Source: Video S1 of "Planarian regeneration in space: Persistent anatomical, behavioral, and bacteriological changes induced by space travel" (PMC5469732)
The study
The authors sent whole and amputated Dugesia japonica flatworms to the International Space Station for about a month, kept matching sets on Earth, and compared their form, behaviour, water chemistry and bacteria.

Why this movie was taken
After about a month sealed in 50 mL tubes (half spring water, half air), worms were moved to a Petri dish of fresh Poland Spring water and examined. According to the caption, these are Earth-only controls, kept at 20˚C in the dark, gathered in the middle of the dish under bright light from above. Single colour view, no fluorescent marker; camera on a dissecting microscope. The dark bodies are live worms. Frame interval and scale are not given.

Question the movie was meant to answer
What posture and movement do the worms show after transfer into fresh water?

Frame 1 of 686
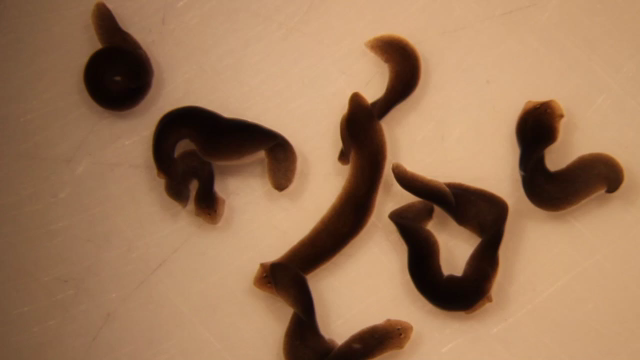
These are *Dugesia japonica*, free-living flatworms with a brain in the head, paired ventral nerve cords and a body wall of longitudinal, circular and diagonal muscle. Undisturbed planarians normally glide flat on ventral cilia beating in mucus, while muscle steers, shortens or twists the body. They have no lungs or circulation, so gases cross the epidermis directly, and protonephridia help remove excess water. An abrupt change in water chemistry therefore reaches the tissues quickly. The transfer tests how nerve and muscle cope with fresh water after a month in sealed tubes, under bright light that planarians usually flee.

Most of these worms are not in the flat gliding posture. One is wound into a tight coil with one end protruding, others are hooked or folded, and a sharply twisted open loop could be one worm or two crossed worms. These shapes imply strong, uneven contraction of the body wall. One long worm lies comparatively extended. Paired eyespots and intact, broad heads are visible on several animals, so the bending is not obviously due to head loss.

Handling, light avoidance or a response to the new water could each produce these shapes. A single frame cannot separate active writhing from sustained contraction, and the caption's Earth-control identity remains provisional.

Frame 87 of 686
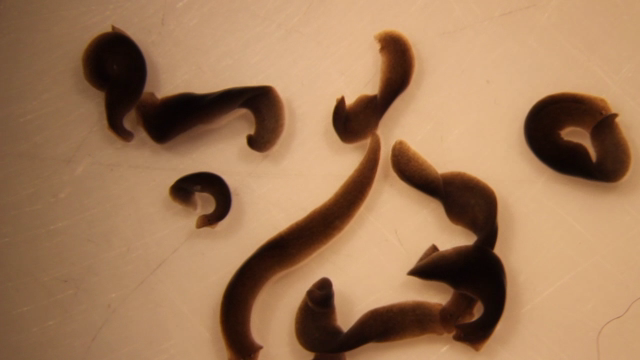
The worms are actively moving rather than locked in contraction, and their motor states differ. The extended worm advances head first by roughly a third of its body length, drawing out a slender tail. Its smooth outline, with no travelling bulges, suggests ciliary gliding while muscle steers the head through a turn. Cilia, nerve and muscle therefore still work together in this animal.

Its neighbours bend largely in place. The worm at the far side curls head toward tail into a nearly closed ring, and the tight coil unwinds enough to push out its inner end while its protruding end draws in. The open loop collapses, and separate heads at its base show that it is two crossed worms, one long and spirally twisted, the other sharply folded. Shifting, unequal contraction of longitudinal and diagonal muscle probably drives these bends. Light and handling reach all the worms, so individual sensitivity or recovery time may explain why only one clearly glides.

What looked like one intricately folded worm is a large animal overlapping a small one, now separate, so some of that apparent folding was overlap.

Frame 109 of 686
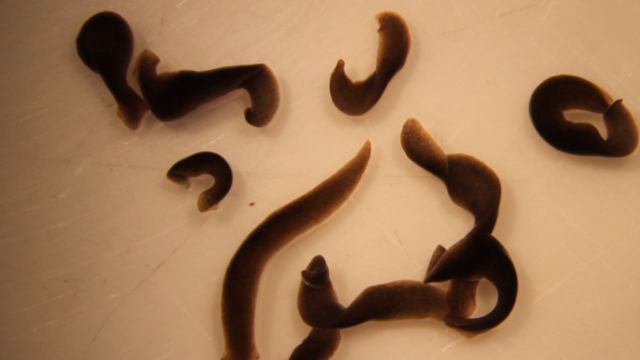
The worms again split into gliding and bending. The extended worm keeps moving head first at a roughly steady pace, drawing its tail clear of the hooked neighbour it had been touching. Its outline stays smooth, so ventral cilia probably still provide the thrust. The other worms shift together while scratches beneath them stay put. That shared displacement is water drift or dish movement, not locomotion.

Several bends are relaxing or being redistributed. The tightly coiled worm pushes out its free end, which broadens into a pale tip. The hooked worm beside the extended worm's tail opens a sharp kink into a smooth U, and the sharply folded worm of the crossed pair reopens a rounded arc. Local body-wall muscle therefore remains adjustable. By contrast, the ringed worm and the small worm freed from the large one largely hold their curvature, suggesting sustained one-sided contraction. Whether bright light, handling or fresh water maintains it is unresolved.

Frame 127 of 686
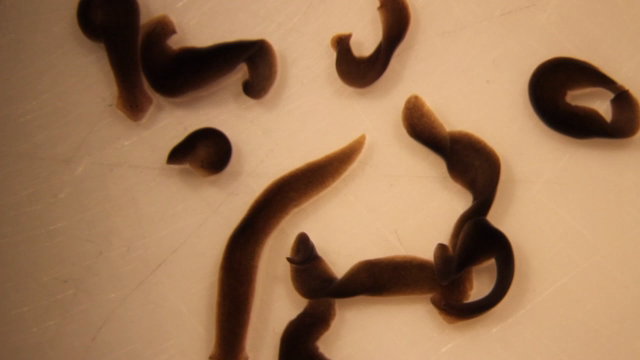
The worms keep reshaping themselves, and neighbours change in opposite directions. The small worm beside the extended animal steadily curls its head inward, recognisable by an eyespot and pale margin, until its open U becomes a closed coil. Muscle on the concave side is probably still shortening, so this is active tightening rather than a fixed posture. The tightly coiled worm meanwhile lengthens its neck, and the pale tip now shows eyespots, so its head leads the uncoiling. In the crossed pair, the sharply folded worm stays still for most of the interval, then quickly withdraws a pointed fold.

The extended worm looks nearly stationary over the scratches, but its neighbours all shift past it toward its tail. Measured against them it is still advancing head first at about the pace it had before, so its cilia have probably not paused. A particle drifts over its back from one flank. It may be carried by water above the worm, so it says little about the ciliary current.

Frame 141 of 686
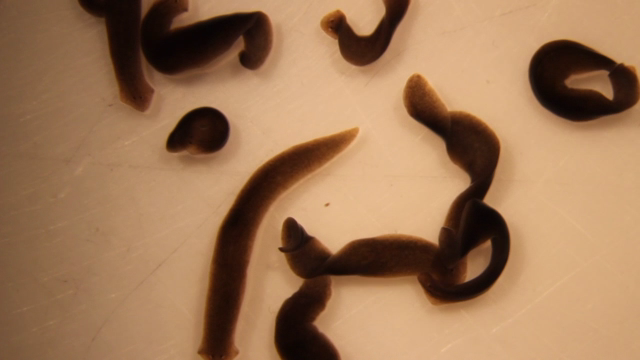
The worms mostly hold their contracted postures while a few heads loosen. The hooked worm near the edge of view swings its head outward, opening its U and presenting a broader face with eyespots. The coiled worm's extended head also moves forward relative to its neighbours, so its neck is probably still lengthening. Both changes suggest longitudinal muscle is relaxing near the head. The small worm instead stays wound up, while the ring and the spirally twisted worms barely change apart from the shared displacement, consistent with sustained, uneven muscle tone.

The extended worm keeps gliding: relative to its neighbours its tail follows forward by about a twentieth of its body length, although the shared displacement carries the whole group the other way over the scratches. The particle emerges from its concave flank and travels away sideways. That path gives no sign of a tailward ciliary current; it may simply have crossed the worm in another layer of water.

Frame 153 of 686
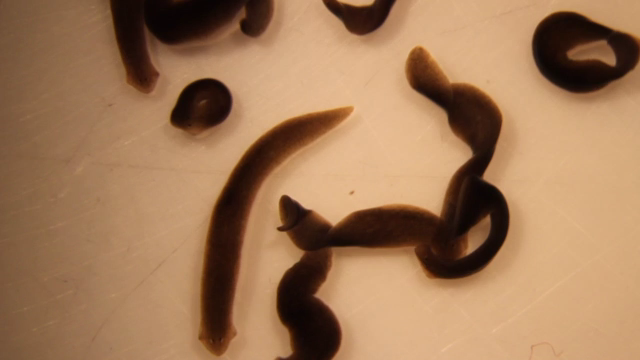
The worms mostly keep their contracted shapes, while two animals still work their heads forward. The coiled worm's head again trails the shared displacement of its neighbours, so its neck is probably still lengthening. The extended worm trails them too, which fits continued forward gliding. Its head comes fully into view with paired eyespots and flared auricles. The small wound-up worm opens a faint central gap, a slight relaxation at most. In the crossed pair, a small flap edge gradually disappears, probably by flattening or sliding behind a fold.

A thin fibre entering near the bottom moves with the worms, while the particle heads sideways. The worms and fibre also shift in bursts while the scratches stay fixed, so the dish is probably being moved over a scratched stage. On that reading the extended worm is creeping head first within the dish.

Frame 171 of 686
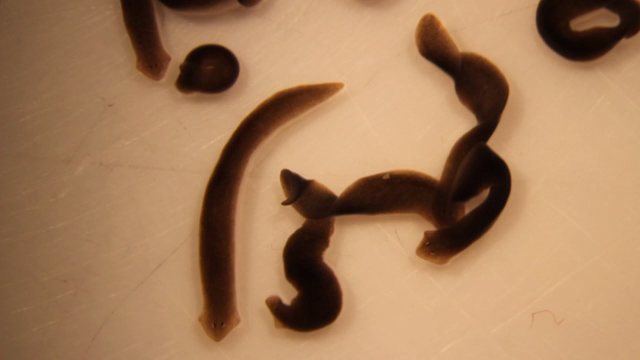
The sharply folded worm of the crossed pair is freeing its front end. Its head, at first barely visible with one eyespot among the overlapping bodies, gradually swings clear until both eyespots and the auricles show, while the tight arc behind it opens into a straighter diagonal. Longitudinal muscle on the inner side of the bend is probably relaxing, perhaps with contraction on the opposite side. Its folded rear barely changes, so muscle tone is being released regionally, head first.

The coiled worm's neck also keeps lengthening. The extended worm moves forward relative to the fibre, its tail following at a similar pace, which supports slow gliding more than stretching. The small worm stays wound up, though its head margin shifts into a small knob; the ring largely holds its curve. Another hooked worm has come fully into view beside the spiral worms, its pale head turned outward from a tightly bent body.

The fibre still travels with most of the worms over fixed scratches, favouring dish movement. The particle crosses above a spiral worm without obvious deflection, so it offers little evidence of ciliary flow.

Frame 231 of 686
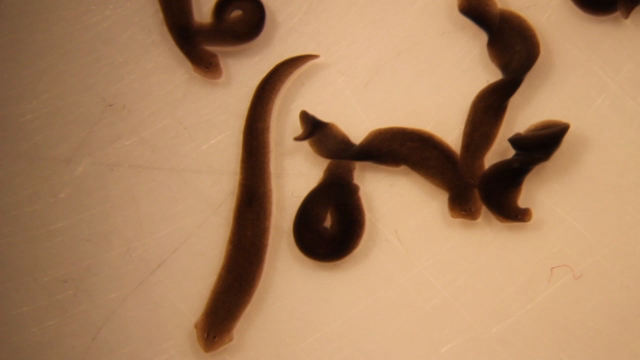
The worms are still working their muscles in opposite directions. The newly visible hooked worm, not the one that loosened near the edge of view, sweeps its head inward steadily until it meets its own trunk and slips out of view behind or beneath it, leaving a closed loop. Longitudinal muscle on the concave side is probably shortening. The small worm does the opposite, unwinding its front end from the tight coil until it meets or crosses the neck of the uncoiling worm. The extended worm keeps gliding head first relative to the fibre while it turns from a simple arc into a shallow S, so cilia probably drive it and muscle steers.

The twisted group is separating. The folded worm pulls its freed head away, still sharply folded. A second head then emerges at the junction and broadens to show eyespots; it belongs to the spiral worm that lies crosswise. The remaining arms are therefore two crossed spiral worms, so some apparent looping was overlap. Their individual twists persist, though, and suggest sustained uneven muscle tone.

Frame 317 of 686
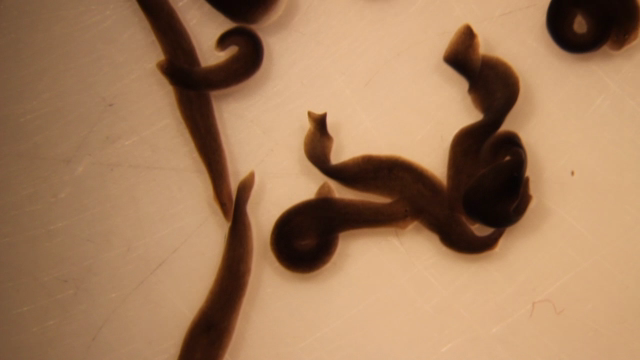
The worms' front ends keep loosening and travelling while the rear twists hold. The hooked worm's head emerges on the far side of its own trunk, with eyespots and flared auricles, and pushes steadily forward until it meets and overlaps the neighbouring spiral worm. Its body stays coiled behind, with the tail as a pale stub. The earlier inward sweep was therefore not just tightening: the worm was following a curve across its own rear, probably with one-sided longitudinal muscle steering while the front lengthened.

The coiled worm draws out a long, straight front that advances beyond dish drift until its head, narrowed or tilted, touches the extended glider's tail. It may now be gliding too. The glider continues ahead and its head leaves view, while the small worm relaxes from a closed coil into an open hook.

The sharply folded worm instead packs into a knot against the spiral pair, as one spiral worm's head turns beneath it. Recovery therefore remains uneven among worms sharing the same water and light.

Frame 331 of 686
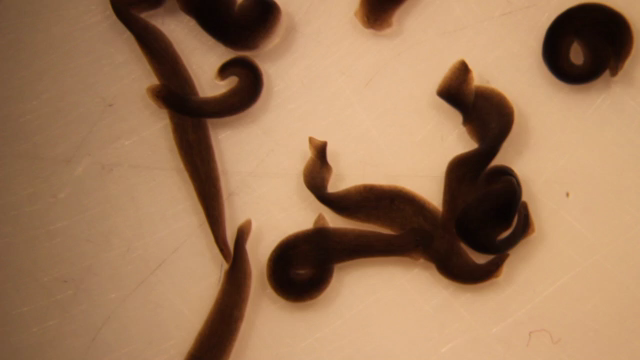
Two worms now travel head first in line. The glider, whose head is already out of view, keeps drawing its tail forward, and the formerly coiled worm follows with its narrowed head against that tail, advancing by nearly the same distance relative to the other worms. Its rear, only now entering view, is no longer a tight coil: it tapers through one remaining bend close to the large worm. The uncoiling that began at its head has therefore reached most of its body, and cilia probably now drive it. Whether it follows its neighbour's mucus or only touches it by chance is unclear.

The hooked worm's head also pushes forward: its eyespots and pale margin show at first, then merge into a dark patch as it crosses the spiral worm. Its coil and tail stub move only with the dish, so the front is probably lengthening while muscle tone keeps the rear wound.

The knotted worm loosens slightly, opening a gap as one edge swings outward. The spiral bodies and ring barely change, again suggesting sustained, uneven contraction.

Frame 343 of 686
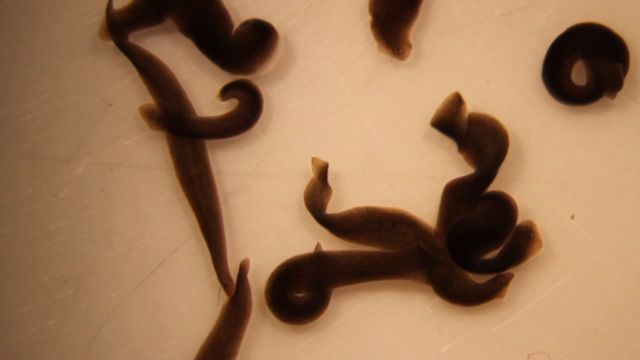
The worms' ends keep loosening while most coils and spirals stay wound. The knotted worm changes most: a broad, pale-edged end, probably the head, swings outward as the fold behind it opens into a rounded loop. Longitudinal muscle is probably relaxing near that end while the loop stays contracted. A newly visible worm pushes its head in faster than the dish movement and swings it sideways. The small worm's head also edges out past the flank of the worm it crosses, showing an eyespot.

The hooked worm's pale head margin disappears against the spiral worm, so its head has probably slipped farther across or tilted; its coil mainly moves with the dish.

The glider keeps advancing, more of it passing out of view. The formerly coiled worm still follows with its head against the glider's tail, but it gains less ground than the glider does, so it is no longer quite keeping pace. Its narrow rear runs beneath the large worm's head, with a thin point beyond that is probably its own tail tip.

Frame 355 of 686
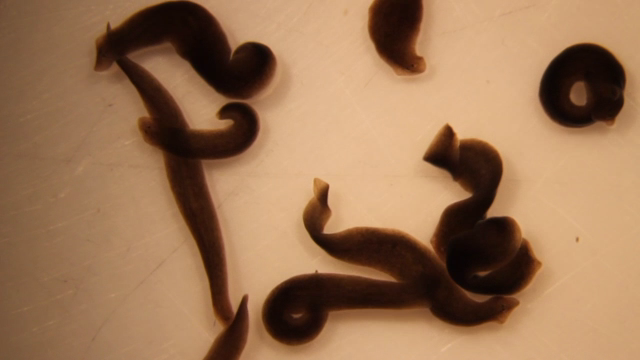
The worms keep trading contraction between body regions, and the knotted worm gives back part of its release. Its loop closes down on the broad end that had swung out, narrowing the gap between them, so longitudinal muscle is probably shortening again. The upper spiral worm also compacts slightly: its pale end moves toward the knot faster than the dish movement. Beneath them, the crosswise spiral worm pushes its head outward, and it broadens until its eyespots show.

The hooked worm's tail stub gradually slips behind its trunk while the coil holds, perhaps by rolling or winding in. The newly arrived worm stops outpacing the dish movement and curls its head sideways, which looks more like turning than gliding.

The glider's pointed tail continues forward, and the formerly coiled worm still creeps after it, its narrowed head becoming blunter at the point of contact. At that worm's other end the tapering tail lies beneath the large worm's head with only a thin point past it. Apart from this taper the worm is now almost straight, the most complete uncoiling so far.

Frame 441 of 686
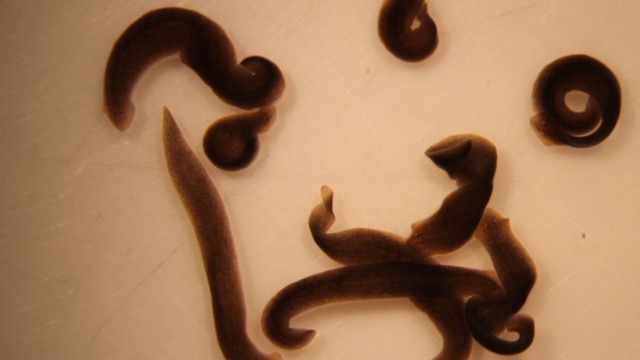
Several worms now free their front ends and move while their rears keep contracting. The knotted worm opens steadily into a C, shows its eyespots, then stretches its head out beside the upper spiral worm; only its tail stays curled, so longitudinal muscle is probably relaxing from the front backward. The hooked worm behaves similarly: its head emerges past the crosswise spiral worm and advances as its tail coil loosens to a hook. That spiral worm's head leaves view with its rear still twisted.

The formerly coiled worm completes its recovery. Its pointed tail slides out from beneath the large worm's head and keeps moving forward while its neighbours hardly shift, its head turns after the first glider, and that first glider's tail leaves view. A tightly wound worm has thus become an extended, probably ciliary glider.

Curling continues elsewhere. The small worm quickly pulls its head back from across this glider into a tight ball, then slowly pushes its head out on the other side. The newcomer winds up too. The ring worm's head passes beneath its own trunk and reappears further round, so the ring I read as sustained contraction is partly a worm circling.

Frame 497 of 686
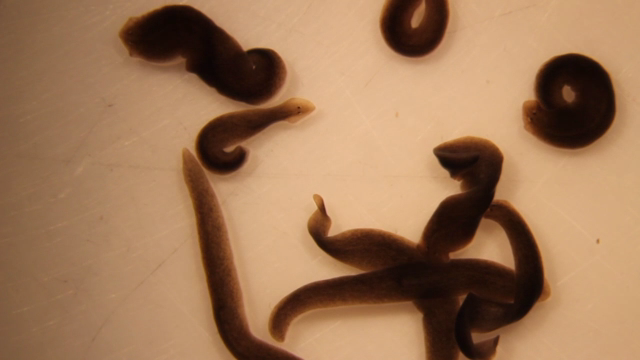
Muscle tone is being released in several worms, with head-first progress in three. The formerly coiled worm is now the only glider in view, and its pointed tail keeps following its front past stationary scratches while its neighbours hardly shift, so this is real travel, probably ciliary. The small worm steadily draws its head out of its tight ball until its eyespots show, and its tail coil opens into a hook, consistent with relaxing longitudinal muscle. The long hook-tailed worm slides its head beneath the formerly knotted worm; a pale tip then emerges beyond as the tail unbends and trails, evidence of forward movement rather than only stretching.

Others redirect or tighten. The large worm beside the small one swings its head outward while its front shortens and broadens, its tail still coiled. The formerly knotted worm bends its head inward against the upper spiral worm, whose twist persists. The ring worm's head barely advances while its inner gap narrows, closing fastest late in the interval, so contraction now outweighs the circling I described earlier.

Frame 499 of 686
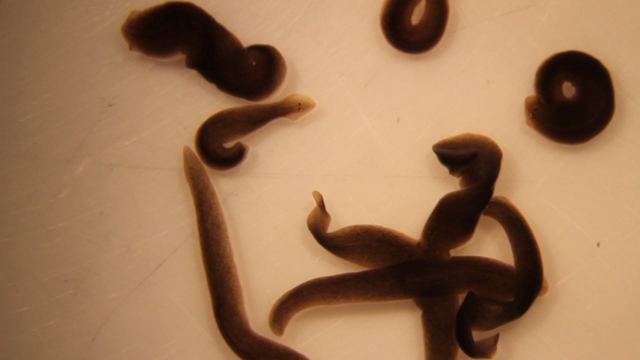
The worms keep their postures over this very short interval, so there is no clear new contraction or release. The ring worm's inner gap stays the same size, which means the late tightening noted earlier does not visibly continue here. The folded front of the formerly knotted worm, the hook of the small worm and the upper spiral's twist also persist, so body-wall muscle probably holds these bends at least briefly.

Nearly all the animals shift together over stationary scratches, which is passive displacement rather than locomotion. The glider's tail shifts slightly less than its neighbours, compatible with continued slow head-first gliding, but the difference is too small to establish it. Two specks move slightly the opposite way to the worms, so they probably lie in a different layer of water and say little about ciliary flow.

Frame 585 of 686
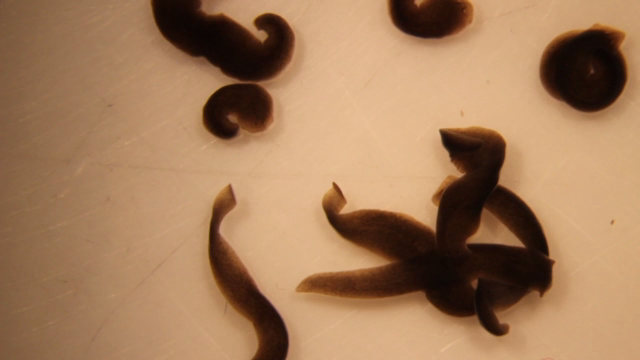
The worms keep switching between release and contraction, at different speeds. The small worm holds its head out for most of the interval, then abruptly shortens, broadens and curls into a compact C, so its earlier release was temporary. Strong longitudinal contraction is likely, with no obvious contact to trigger it. The large neighbour's tail coil instead opens gradually into a hook. The crosswise spiral worm, whose front had run straight out of view, draws it back into a rounded bend beneath the cluster.

The hook-tailed worm withdraws its head from beneath the arched, formerly knotted worm, narrows and twists it, then crosses over the top with auricles flared. This redirection suggests that its brain and head muscle still coordinate steering. Late on, the arched worm's pale head emerges beyond the upper spiral worm, whose twist persists.

The ring worm's gap closes and its head disappears, then reappears further round. Winding and circling therefore occur together, rather than contraction simply replacing circling. The glider's tail still follows forward against the shared displacement but acquires a twist, so locomotion, probably ciliary, can continue alongside uneven muscle contraction.

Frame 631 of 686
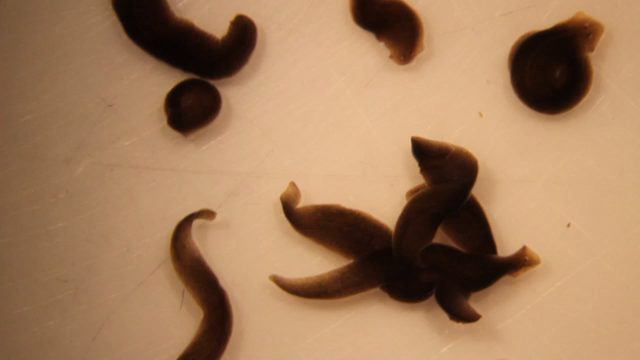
The worms again show opposite muscle states, with heads extending while some bodies stay wound. The small worm quickly finishes its contraction, closing from a C into a compact ball within the first part of the interval, then holds it, consistent with sustained longitudinal tone. The hook-tailed worm gradually pushes its head beyond the arched worm on a narrowed neck, its eyespots coming into view. Circular muscle probably helps squeeze the front longer while longitudinal muscle relaxes. The ring worm likewise extends a broad, eyespotted head from a coil that barely opens.

The newcomer swings its head outward from its curl, and the large worm's tail unbends further. The arched worm's head shows an eyespot, then becomes mostly covered as the upper spiral worm bends over it, so its emergence was temporary.

The glider's tail advances relative to the fibre while its trailing curve nearly keeps its place, supporting gliding along its own path, although the tip curls into a hook.

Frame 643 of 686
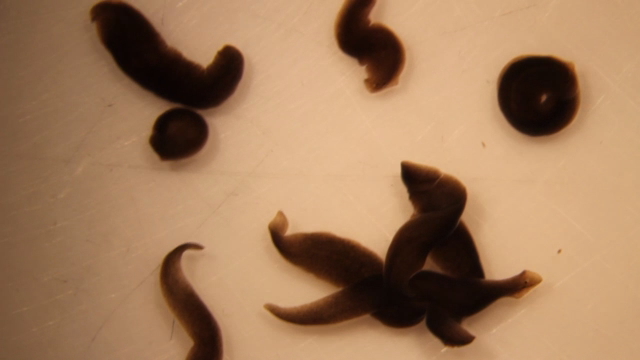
The ring worm gives up the head extension noted last time. Its broad front shrinks steadily back against its own coil until only a small pale point remains on the rim, while the central gap opens to a bright slit. Overall tightening would be expected to close that gap, so the head is more likely curling or sliding along its own trunk, perhaps resuming its circling, with longitudinal muscle shortening on one side.

The hook-tailed worm does the reverse. Its neck keeps drawing out and its head advances beyond the shared displacement, while its tail follows only slightly, so stretching probably contributes more than gliding. The arched worm's last pale margin disappears beneath the upper spiral worm, whose twist holds.

The small worm stays balled, with a faint notch appearing at its edge, so its contraction is largely sustained. The glider's tail stays hooked and gains little on the fibre, so continued travel is not clearly shown here.

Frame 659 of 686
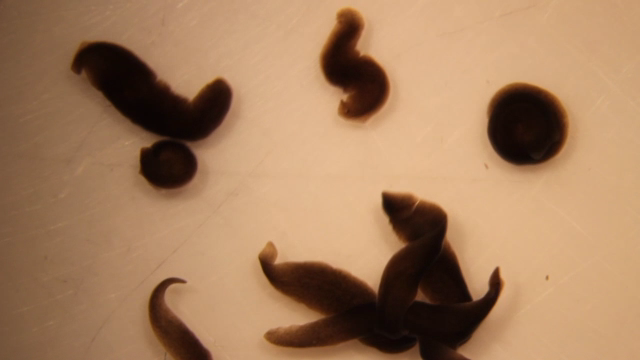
The hook-tailed worm stops reaching forward and redirects its head. The head it had been extending steadily swings toward the upper spiral worm and draws back, until the neck is strongly curved and the tip looks narrow, with its eyespots no longer clear. Longitudinal muscle is probably shortening on the side facing the spiral, with some twisting or tilting of the head, so its steering remains flexible. In the same cluster, a neighbouring pointed end shortens and becomes blunter.

The ring worm's central slit shrinks early, then closes, while a pale margin spreads along its rim and a small pale wedge appears late on the opposite side. Last time's gap was therefore brief, and tightening and circling probably continue together.

The worm at the edge of view, drifting further in, curls its eyespotted head toward its own flank. The small ball and upper spiral stay contracted, and the glider's hooked tail barely outpaces the shared displacement, leaving its travel uncertain.

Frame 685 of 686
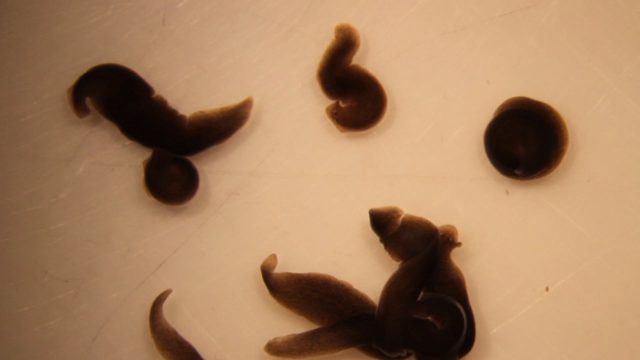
The worms end the movie still mixing release and contraction, with no shared return to flat gliding. The hook-tailed worm continues the turn noted last time: its narrowed front sweeps inward and winds into a coil across the arched worm, fastest early on, so longitudinal muscle is probably shortening on the inner side. Beside it a head with flared auricles emerges gradually past the upper spiral worm, most likely the arched worm's covered head pushing out again.

The large worm does both at once. Its blunt, bent tail draws out into a straighter point while its opposite end hooks more tightly, which suggests regional control of muscle tone. The small worm stays balled, though its pale projection shifts toward the large worm's flank, and the ring worm stays closed. The glider's tail unhooks but gains little ground.

These animals therefore remain responsive but mostly curled or twisted. Whether fresh water, light or handling sustains that is not resolved here.

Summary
These planarians move by two systems: ventral cilia drive gliding, while nerves coordinate longitudinal, circular and diagonal body-wall muscle to steer and reshape the body. The frame interval is not given, so times are frame numbers. At frame 1 most worms are coiled, hooked or twisted and one lies extended. That worm glides head first from the start at a fairly steady pace, until its head (317) and then its tail (by 441) leave view. Its smooth outline suggests ciliary thrust. A second worm, tightly coiled at frame 1, extends its head (109–153), straightens behind the first glider (231–355) and by 441 is gliding itself, continuing more slowly and with a twisted tail to 631. The others mostly bend in place, and their shared displacement is probably dish movement over a fixed, scratched stage. Several free their heads while the rear stays wound (171, 317–343, 441), implying regional release of longitudinal muscle. Release is often temporary: the small worm extends its head by 499, then contracts abruptly by 585 and balls up by 631. The ring worm combines circling with tightening, and the upper spiral worm stays twisted. Overlap made some early shapes look more folded than they were.

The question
The movie answers it largely. Most worms remain coiled, hooked or spirally twisted from start to finish (1, 153, 343, 499, 685), but they are not immobile: heads extend, turn and withdraw, and coils loosen and retighten (343, 441, 585, 631). One worm glides from the outset and a second goes from tight coil to glider (109–441), so curling here is reversible, although there is no general return to flat gliding. The companion movie, captioned as space-exposed worms, shows mostly curved animals that stay in place and change shape little over more than 2,000 frames. At 80 frames apart, worm outlines differ by about 43% here and 17% there, although the frame intervals are unknown. That contrast fits the supplied captions and makes a swap unlikely, without proving identity. The cause of the curling remains open: there is no view before transfer, and fresh water, handling and light act together.

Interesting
1. Heads often release while rears stay wound (171, 343, 441), though not always: the large worm's tail straightens as its other end hooks (685). In other work on this species, local light or touch makes the head turn, the middle elongate and the tail contract, and cut pieces still do all three (PMC11879593). Bright light may therefore drive regional circuits that do not need the brain. Moderately sure of the pattern, unsure of the cause. Test: light head, middle or tail separately after transfer, in intact worms and headless fragments.

2. One worm's spiral twist persists while its neighbours change (343–685). In other planarian work, a dopamine D2 antagonist at high concentration gave corkscrew postures (reviewed in PMC11627082), so altered transmitter balance or unequal diagonal muscle tone is possible. The persistence is clear; the mechanism is a guess. Test: apply dopamine or acetylcholine receptor drugs before transfer and image the muscle fibres.

3. Worms sharing water and light recover very differently: one tight coil becomes a glider (109–441) while the small worm repeatedly releases and contracts without obvious contact (441–631). Size, recovery time or sensitivity may differ. Sure of the variation, unsure of the cause. Test: follow isolated, size-matched worms in old and fresh water under dim and bright light.

